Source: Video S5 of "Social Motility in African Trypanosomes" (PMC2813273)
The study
The authors put procyclic (tsetse-fly midgut stage) Trypanosoma brucei, a flagellated single-celled parasite, on semisolid 0.4% agarose plates instead of in suspension culture, and film how the cells behave on the surface over hours to days.

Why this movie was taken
Within days of inoculation, densely packed parasites extend outward from the inoculation site as radial projections. This movie is a close-up of the lateral (side) edge of one projection, away from its tip. The cells are unlabelled and seen in transmitted light in greyscale; there is one panel and no RNAi treatment is mentioned. Which of the parent lines used (Antar 1 or 29-13) was filmed is not stated. Time-lapse on an inverted microscope, probably at room temperature; total 8.9 h in 51 frames, so about 10.7 min per frame. No clock or scale bar is visible in the frames, and the scale is not reliably known.

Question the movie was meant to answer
What do individual cells at the lateral edge do over time, and what happens to the edge itself?

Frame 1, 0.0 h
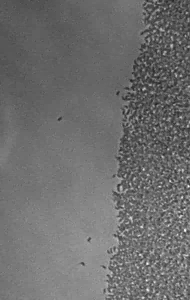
Procyclic *Trypanosoma brucei*, the form that lives in the tsetse midgut, is built around a single flagellum attached along its body. Work in suspension culture shows that its beat, usually running from tip to base, drives the cell forward flagellum-tip first. On semisolid agarose each cell must instead move across a wet surface, where the thin liquid film, contact with neighbours and possibly secreted or depleted solutes could all influence where it goes. Here the parasites have already massed into a projection, and the movie asks whether cells on its flank leave, return or stay, and whether the flank advances as a result.

At the start the community is crowded and sharply bounded. Parasites pack the projection so tightly that individuals are hard to separate, while the agarose beside it is almost empty. The margin is rough at the scale of single cells, with some bodies jutting outward and a small row lying side by side, so no smooth sheet of cells encloses the group. A handful of lone parasites already sit on the open surface, some close to the flank and one much farther out. They probably came from the projection, but a single frame cannot show their origin, whether they are motile, or which way they are heading.

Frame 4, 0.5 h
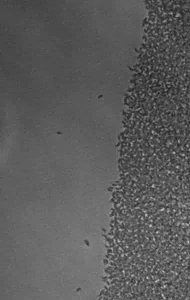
The flank is restless, with parasites shifting continually while the group holds together. The cells lining the margin are rearranged in every frame, and the small side-by-side row has gone, so edge cells probably wriggle past one another and are not locked in place.

The lone parasites are at least partly motile. If nearest positions mark the same cell, the one just off the flank moved a few body lengths outward in the first ten minutes, then stayed almost put. The most distant one also shifted, then mainly changed orientation, while another travelled along the flank. In suspension, procyclics could swim much farther in ten minutes. The small net steps therefore suggest pausing, frequent reorientation or drag from the thin liquid film, although excursions between frames would be missed.

Part of the flank has bulged out by about one or two cell lengths while the rest merely fluctuates. That is too little to establish that the whole side is advancing, and no lone cell can yet be shown to have left or rejoined the group.

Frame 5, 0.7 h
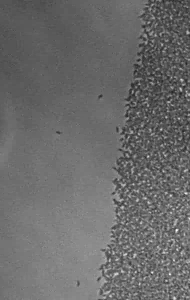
Parasites are probably now passing back into the community as well as out of it. The stout lone cell that lay a few body lengths off the lower flank is gone, and open agarose is left in its place. Rejoining the crowd is the simplest explanation, because the margin was within easy reach and the open surface now holds one fewer well-separated cell. Its path was not captured, though, and it could instead be the body now lying just off the margin further down.

Higher up, another parasite sits narrowly apart from the flank, perhaps starting to leave or just returning. The two cells farthest up the open surface barely moved, while the lowest turned and shifted about one body length, so lone cells differ in how active they are.

The flank pushes out in some stretches and draws back by one or two cell lengths in others. This favours local exchange and jostling of edge cells over steady sideways advance, whether or not they are dividing.

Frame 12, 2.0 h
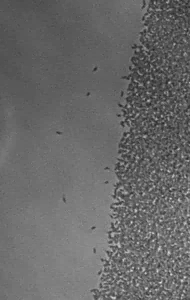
More parasites now sit out on the open surface. About eight are clearly separate, up from three or four, so scouting from the flank outpaced returns over this interval. If nearest positions mark the same cells, two trypanosomes that began close to the margin each worked outward by about five body lengths in roughly an hour, directly supporting departure. Their progress was uneven, and one stalled at the end. Flagellar beating probably drives these trips, with pauses where it idles or the liquid film grips the cell.

Other loners differ: one travelled along the flank, then held position for over half an hour, and the most distant has stayed put throughout, so it may be resting, stuck or dead. The lowest disappeared midway, either rejoining or leaving the field.

The flank itself moved out by at most about one cell length in places. Individuals venture out, but the crowd does not follow, perhaps because cell contacts or surface liquid hold it together.

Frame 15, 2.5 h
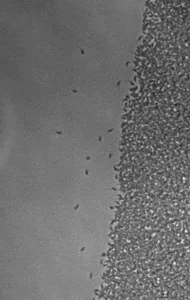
The parasites trade places across the flank in both directions, with returns winning first and departures afterwards. Within ten minutes the pair just off the middle of the flank vanished, leaving open agarose where they had been. They most likely rejoined the crowd a body length or two away. One lower scout was also lost, so the well-separated cells fell from eight to about five. About a dozen are now out, several close to the margin.

New scouts seem to travel in bursts. Two cells appeared between 2.1 and 2.3 h, roughly three to five body lengths off the flank, then barely moved. This fits a short flagellum-driven run followed by a pause, and shows that the slow outward trips described earlier are not the only pace. Another scout probably drifted back toward the crowd, while the most distant cell still has not moved.

Despite this traffic, the flank only roughens and smooths, holding its line within about a cell length. Leaving cells evidently do not pull neighbours along.

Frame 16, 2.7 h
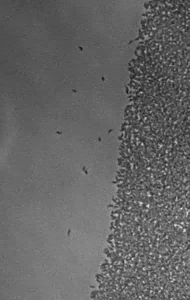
Returns probably outweigh departures over these ten minutes. Clearly separate parasites fall from about twelve to about nine, including two now touching. The scout off the middle of the flank is gone, as is the one near the lower margin. Both were within a few body lengths of the crowd, so rejoining it is likely, though neither path was captured.

Scouting has not stopped. If nearest positions mark the same cell, an upper parasite travelled about two to three body lengths farther out. Three lower scouts have been replaced by a single cell at least three and a half body lengths from where any of them sat, so one of them probably ran while the others returned. The most distant cell and several others barely moved.

Two scouts that were separate now lie almost end to end. They probably met as one moved toward the other, so the pair need not be a dividing cell; whether they attract each other or met by chance cannot be told.

Edge cells are reshuffled and the flank bulges by up to about one cell length in places, notably near both ends, with little change between. Some bulging may come from returning cells merging, but this is still within earlier fluctuations and does not yet show lasting advance.

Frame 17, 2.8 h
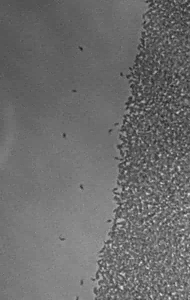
Parasites keep changing places across a flank that is not advancing. The two touching scouts have come apart. One probably travelled about three body lengths along the flank, and the other is no longer beside it, having perhaps rejoined the crowd. Contact therefore did not hold the pair together, although separation alone does not exclude a division that has just finished.

Another scout near the upper flank either rejoined or is the cell now just off the margin, about three body lengths closer in. Meanwhile, two parasites have appeared off the lower flank, and one sits outside a small gap in the margin that it may have just left.

The scout farthest from the flank turned and shifted about one body length toward the crowd, if it is the same cell. If it is also the earlier "most distant" cell, it was pausing and not dead or permanently stuck: it had held one spot with almost unchanged posture for more than two hours.

The upper bulge has drawn back by about a cell length, so it was temporary jostling. The lower one shrank only at its very end, and the margin just above it pushed out by a little under a cell length.

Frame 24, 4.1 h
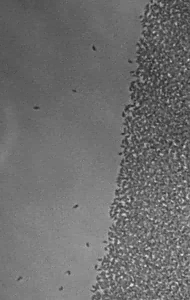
The open-surface parasites roam by run and pause, and the longest runs have not brought the flank with them. If nearest positions mark the same cells, two scouts moved roughly five to eight body lengths farther from the crowd within about ten minutes just after 2.8 h. Both later travelled mainly parallel to the flank, and then nearly stopped by about 3.7 h. Flagellar beating probably drives these bursts, while the pauses could reflect an idle beat or grip by the liquid film. Direction is not fixed, since the uppermost scout moved about two body lengths back toward the flank, then halted without rejoining.

Another cell kept its place for the whole 1.3 h but changed its angle in several frames, so it is probably alive and pivoting. Nearer the margin, returns came first: separate cells fell from about eleven to six by 3.0 h as the flank's near neighbours vanished, then others appeared lower down. About eight remain well out.

A notch opened in the lower flank at 3.9 h and filled by 4.1 h. Neighbours probably slid into it, as growth would be too slow. Overall the edge shifts by only about a cell length.

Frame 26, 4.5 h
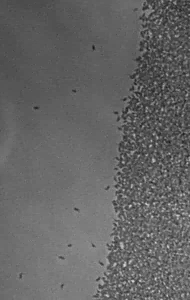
Departures slightly outpace returns over these 20 minutes, raising the clearly separate parasites from about nine to about twelve, still without net advance of the flank. One scout appeared about two body lengths off the middle of the flank by 4.3 h, then shifted only about one body length along it. Another now sits just outside the lower margin. Near the upper flank, a cell edged about one body length outward, then vanished by 4.5 h, probably a brief outing that ended in rejoining.

Activity is uneven. The lower scouts shifted by two to three body lengths per frame, some along the flank, though they are too intermixed to follow with certainty. The three upper ones stayed in place. One swung through about 70° and back and another turned slightly, so at least the first is probably alive and pivoting, perhaps because flagellar beating cannot overcome grip by the liquid film. The farthest did neither. It is probably the scout that ran outward just after 2.8 h and kept moving until about 3.7 h, so it was alive then and has since idled, become trapped or died.

The flank pushed out by up to a cell length in its upper half and drew back similarly lower down, consistent with continued jostling.

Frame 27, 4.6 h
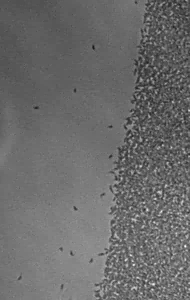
The flank keeps shedding and reabsorbing single parasites at roughly equal rates, so about a dozen stay clearly separate. Two trypanosomes now sit a body length or two off the middle of the flank, where the agarose was clear ten minutes ago. The upper one may be one of the pair that jutted from the margin just above, because that pair is gone and the edge there has drawn back by about a cell length. This is a likely departure, although the move itself was not captured.

Lower down, one cell touches the margin almost end-on and could be leaving or rejoining. The scout off the lower-middle flank slid a further one to two body lengths, partly outward. Of the three upper loners, one swung about a quarter turn without travelling, supporting pivoting by a live cell, while the farthest again stayed still.

The flank withdrew slightly in its upper half and bulged by up to a cell length below the middle, reversing the last interval's pattern. Local jostling therefore still explains the edge better than sideways advance.

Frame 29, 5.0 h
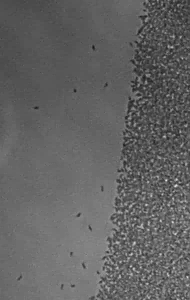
The parasites keep trading places across the flank at a near balance, so about a dozen remain clearly separate although the individuals change. By 4.8 h, the upper of the two cells off the middle of the flank and the two lowest near the margin, including the one touching it end-on, were no longer there. They most likely rejoined. The other middle cell slipped about one body length along the flank, then also vanished. Meanwhile, a scout appeared off the upper flank. It may be the one farther out by 5.0 h, which would mean a run of some nine body lengths, but that link is uncertain.

Two lower scouts met and separated within ten minutes, so contact was again brief. The outermost lower cell swung round, shifted about one body length, then returned to its earlier pose, so it is probably alive but made no net progress here. The farthest upper loner remained still.

The flank indented by about a cell length below its middle, then refilled, while its upper half crept out and its middle withdrew. Neighbours sliding into gaps still explain this better than growth.

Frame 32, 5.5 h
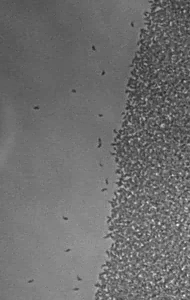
More trypanosomes now sit outside the middle of the flank, where five or six lie within a few body lengths of the crowd on agarose that was almost clear at 5.0 h. The lower group has thinned, so about fifteen are separate overall. Some newcomers probably left the adjacent margin, while others may have travelled along the flank.

Run and pause continues. One lower scout held its place until 5.3 h, then probably moved two body lengths outward. The outermost lower cell, which had only swung out and back before, shifted about two body lengths toward the crowd by 5.2 h and stopped. The farthest upper loner remains still. Two cells paired off the upper-middle flank at 5.2 and 5.3 h had become one by 5.5 h, so this contact lasted longer but probably still broke.

The middle flank pushed out by one to two cell lengths by 5.3 h and held, while the top drew back. Cells probably shifted locally; whole-flank advance is still not evident.

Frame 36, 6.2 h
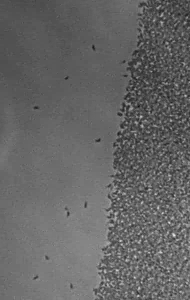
Returns outweigh departures over this interval, so the cluster noted off the middle of the flank was temporary. Clearly separate parasites fall from about fifteen to about a dozen, with most losses among cells within a few body lengths of the margin. These probably rejoined. At 5.7 h one low scout vanished while a short string of cells jutted from the margin beside it, and the string had merged with the crowd by 5.9 h. Two cells newly sit just off the upper flank, probably recent departures.

If nearest positions mark the same cells, a lower scout ran four to five body lengths outward by 5.9 h, then drifted back one or two. An upper loner that had held its place for over three and a half hours, often pivoting, moved about two body lengths after 6.1 h, so long stillness need not mean death. The farthest upper one remains fixed.

The very top of the flank moved out by a little over one cell length, in uneven steps with partial retreats; elsewhere it shifted by a cell length or less, and the earlier push at the middle was kept. As the top had just drawn back, this may be local recovery, not sustained advance.

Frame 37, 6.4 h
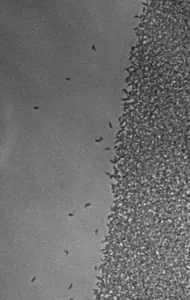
Departures modestly outpace returns over these ten minutes, raising the clearly separate trypanosomes from about eleven to about fourteen. Two now sit within a body length or so of the middle flank, where the agarose was clear, and others have appeared off the lower margin. Most probably came from the adjacent crowd. The two cells just off the upper flank are gone and most likely rejoined, making theirs another brief outing.

Further out, pivoting dominates. One lower scout swung through more than half a right angle with almost no travel, so its flagellum is probably beating without giving net progress. Another may have run three body lengths toward the crowd. The scout off the middle flank now looks longer and bent; a second cell touching it or a dividing cell could explain this. The farthest upper loner stays fixed.

The very top drew back by up to a cell length while the flank just below crept out, so the recent push at the top again looks like local fluctuation.

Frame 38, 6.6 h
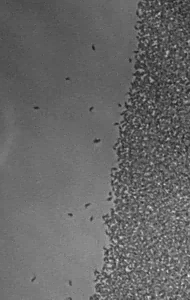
The parasites continue two-way exchange across the flank. Of the roughly fourteen separate trypanosomes, the one lowest off the middle flank and the one hugging the lower margin are gone and probably rejoined. The lower scout that had just run toward the crowd has also gone, from about six body lengths out. It either completed a fast run home or is the cell now lying about seven body lengths away near the lower-middle margin. Meanwhile, several cells sit barely clear of the edge, including a close pair below the middle, and could be leaving or returning.

A scout has appeared farther out from the upper-middle flank. It may be the cell that sat near the margin just below, which would mean a run of four to five body lengths, or a partner shed by the long, bent scout. That scout is now shorter and straighter, so a separated neighbour or simple unbending fits. Most distant loners held still.

The upper flank drew back by about a cell length as the very top and stretches near the bottom pushed out by about half that, again local reshuffling without net advance.

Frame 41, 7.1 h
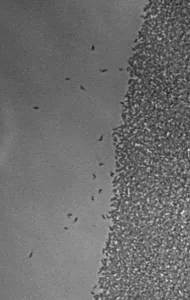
Departures overtook returns late in this interval. Separate parasites dipped to about a dozen at 6.8 h, as the close pair below the middle and other near-margin cells probably rejoined, then rose to about sixteen. By 7.1 h several trypanosomes occupy agarose off the middle flank that was nearly empty. Some probably left the adjacent crowd; others may have come from the lower group. Two more appeared off the upper flank, one about four body lengths out, consistent with a fast run.

The long scout off the upper-middle flank resolved into two adjacent bodies at 6.8 h, formed a V at 6.9 h and appeared single by 7.1 h. Brief contact between cells fits, but late division is possible. If nearest positions mark the same cell, the outermost lower scout paused, then moved three to four body lengths parallel to the flank. Three distant upper loners stayed put.

The very top withdrew by over a cell length by 6.8 h and stayed back, while a stretch below it bulged by about one. Reshuffling explains this interval, although since about 5.3 h the flank as a whole has stood nearly half a cell length outside the line it held over the first five hours, mostly through its middle.

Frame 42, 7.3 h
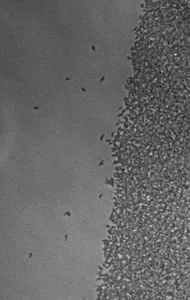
Returns now clearly outweigh departures: well-separated trypanosomes fall from about sixteen to about eleven, so the recent surge off the flank was brief. Two of the cells off the middle flank are gone, and a small clump of perhaps three bodies now juts from the adjacent margin. It may be scouts caught while rejoining, since they lay only about two body lengths away, although edge cells pushing outward could look the same. The near-margin scouts off the upper and lower flank have also probably rejoined.

Farther out, one of two neighbouring lower scouts has disappeared while the other looks broader and bent, so they probably made contact. The scout below shifted about a body length along the flank and turned. An upper scout likewise swung round and moved about one body length, while other loners barely travelled.

The very top pushed back out by up to a cell length as the bottom withdrew similarly. Its earlier retreat was therefore temporary, and local reshuffling still explains the edge.

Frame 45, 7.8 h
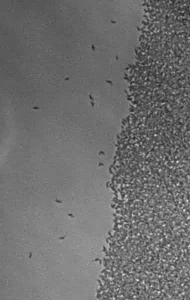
Departures again overtake returns, raising the clearly separate trypanosomes from about eleven to about fourteen, with most of the gain off the upper flank. A scout appeared there by 7.5 h and then stayed put, fitting a fast run followed by a pause. The clump jutting from the middle flank had merged with the crowd by 7.5 h, and two near-margin scouts were gone by 7.7 h, probably having rejoined.

The broad, bent lower scout was indeed two cells: they lay side by side at 7.5 h, then one moved about two body lengths away. They were two neighbours before contact, so meeting and parting explains this better than division. An upper scout looked nearly twice its length at 7.7 h, probably two cells end to end, and was short again by 7.8 h; here division is harder to exclude.

The flank bulged by about half a cell length in a short upper-middle stretch and just below the middle, while stretches above withdrew by up to a cell length and the middle by one to two, partly because its jutting bodies had merged. Scouting still brings no advance in this interval.

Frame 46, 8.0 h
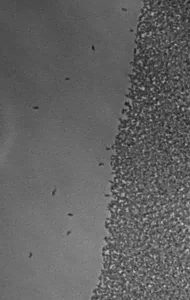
Returns outweigh departures over these ten minutes, mostly along the upper flank. About a dozen trypanosomes remain separate, and three of those lie within roughly a body length or two of the crowd. Two adjacent scouts about five body lengths off the upper-middle flank are gone, together with the scout just above them. If they rejoined, they made fast inward runs, so flagellum-driven bursts can carry cells home as well as out. The flank beside the lost pair now bulges by about a cell length, with bodies jutting outward. Some could be those returning scouts, but neighbours pushing outward would look the same.

One middle scout probably slid a body length toward the margin. A lower scout turned and shifted about one and a half body lengths, and another moved about one toward the crowd, while the farthest upper loner stayed fixed.

The flank also crept out by up to a cell length near the top and along part of its lower half, and drew back by less than that in short stretches between, so the edge still reshuffles with only a slight outward balance.

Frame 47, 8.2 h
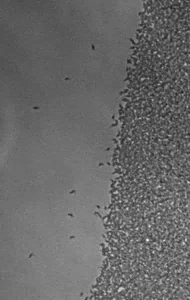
The crowd pushes its flank outward along most of its length, while departures and returns of single cells nearly balance at about a dozen clearly separate trypanosomes. Much of the upper flank bulged by up to about a cell length, parts of the lower flank and the bottom did the same, and the middle held. The average shift is about half a cell length, larger than the usual frame-to-frame jostling. Returning scouts alone seem too few to fill such a stretch, so edge cells probably slid outward together or were pushed from within. One frame cannot show whether this will last.

The scout traffic has shifted down the flank. The two scouts off the top are gone and probably rejoined. Several bodies now sit or jut outside the lower-middle margin, where the agarose was almost clear. One is long and bent, with its inner end touching the crowd; it may be two cells end to end or one stretched cell, and could be leaving or returning.

Farther out, the scout off the lower-middle flank probably turned and moved about three body lengths toward the crowd, stopping well short of it. The scout nearest the bottom pivoted in place, while the farthest upper loner stayed fixed.

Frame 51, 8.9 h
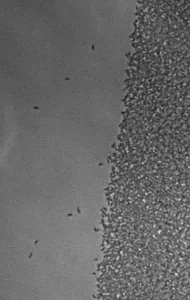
The parasites surge out from the middle and lower flank, then mostly disappear back toward the crowd. Clearly separate cells rise to about fifteen at 8.4 h and fall to about eleven by 8.7 h, where they stay. The long, bent body touching the margin was gone by 8.4 h and had probably rejoined.

One scout gives the clearest outward trip of this interval. If nearest positions mark the same cell, it advanced in uneven steps, travelling about five to six body lengths to end near the outermost lower scout, which barely moved. Another crept slightly toward the flank, then slipped two to three body lengths along it after 8.7 h, while its neighbour only pivoted. The three upper loners stayed put.

The crowd kept the ground it had just gained. The lower part of the upper bulge withdrew by about a cell length, but the very top and parts of the lower flank pushed out to match, so the flank's average position held. It ends about one cell length outside the line it kept for the first five hours. That gain is small beside the scouts' travel, and single cells leave and probably return without visibly leading it. What retains the crowd is not shown; cell contacts or surface liquid are possibilities.

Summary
Procyclic trypanosomes at the flank of this projection roam as individuals while the community holds together. At 0.0 h only about four or five cells sit clear of the crowd. After 2.0 h the number mostly fluctuates between about six and sixteen, ending near eleven. Cells appear off the margin and vanish near it, so departures and returns probably almost balance. Scouts move in bursts, probably flagellum-driven, sometimes five to eight body lengths between frames (just after 2.8 h), then pause, pivot or turn. Some stay in place for hours.

Edge cells constantly rearrange, and most bulges and notches reverse within tens of minutes. Beneath this jostling the flank creeps outward. Its average position is nearly steady for five hours, steps out by almost half a cell length at about 5.2 h and by about as much again at 8.2 h, and keeps both gains. The total is about one cell length: a little more at the middle, lower-middle and top, and least at the upper-middle and bottom. Growth, pressure from within or sideways cell movement could each produce this. Surface liquid or cell contacts may hold the crowd together.

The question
The movie answers this partly. Individual cells leave the lateral edge, wander over open agarose and very probably return. Outward trips are best supported at 0.7–2.0 h and 8.2–8.9 h. Returns are inferred from scouts disappearing near the crowd, as at 2.0–2.5, 7.1–7.3 and 8.4–8.7 h, because ten-minute sampling misses the rejoining itself and prevents secure tracking. Some may be recruited: in another movie of this study, sampled about every five seconds, a community pushes out strings of cells that touch nearby lone parasites, pull back, and finally merge with most of them. The edge stays coherent and constantly reshuffling, with only a small, patchy net advance. Scouts travel much farther than the edge and do not visibly lead it outward. This fits other work in which swimming cells mostly halt at the liquid border of a projection tip and turn back, tip advance does not follow single-cell speed, and the troughs between projections stay nearly in place [PMC7987620]. The movie cannot show what retains or recalls cells, or how the projection tip differs.

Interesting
1. Scouts do not accumulate steadily despite repeated departures. Returns may be biased by a signal, a chemical gradient or surface liquid, but random wandering into a large crowd could suffice. Acid is an unlikely recall signal if these are early procyclics, because communities acidify their surroundings and early procyclics are repelled by acid [PMC8807625]; their stage is not stated here. Confidence in balanced exchange is moderate and in guidance low. Track sparsely labelled cells every few seconds and compare their turning with random-walk simulations, with and without a nearby community.

2. Distant scouts often stop for hours: three upper loners hold position from 7.1 to 8.9 h, the farthest since about 3.7 h. Stopping is not proof of death. That farthest cell had probably run just after 2.8 h, and another moved after 6.1 h, having pivoted on one spot for over three and a half hours. Trapping by thin liquid, flagellar idling or later death are possible. Confidence is high for stillness, low for cause. Use high-speed flagellar imaging, a viability dye and local rewetting.

3. Scouts meet and part, as at 2.7–2.8 and 7.3–7.8 h, without seeding a new group. Adhesion between pairs may be weak, or cohesion may require more cells. Confidence is moderate, since division can mimic contact. Mix two fluorescent lines and measure contact durations at different densities.

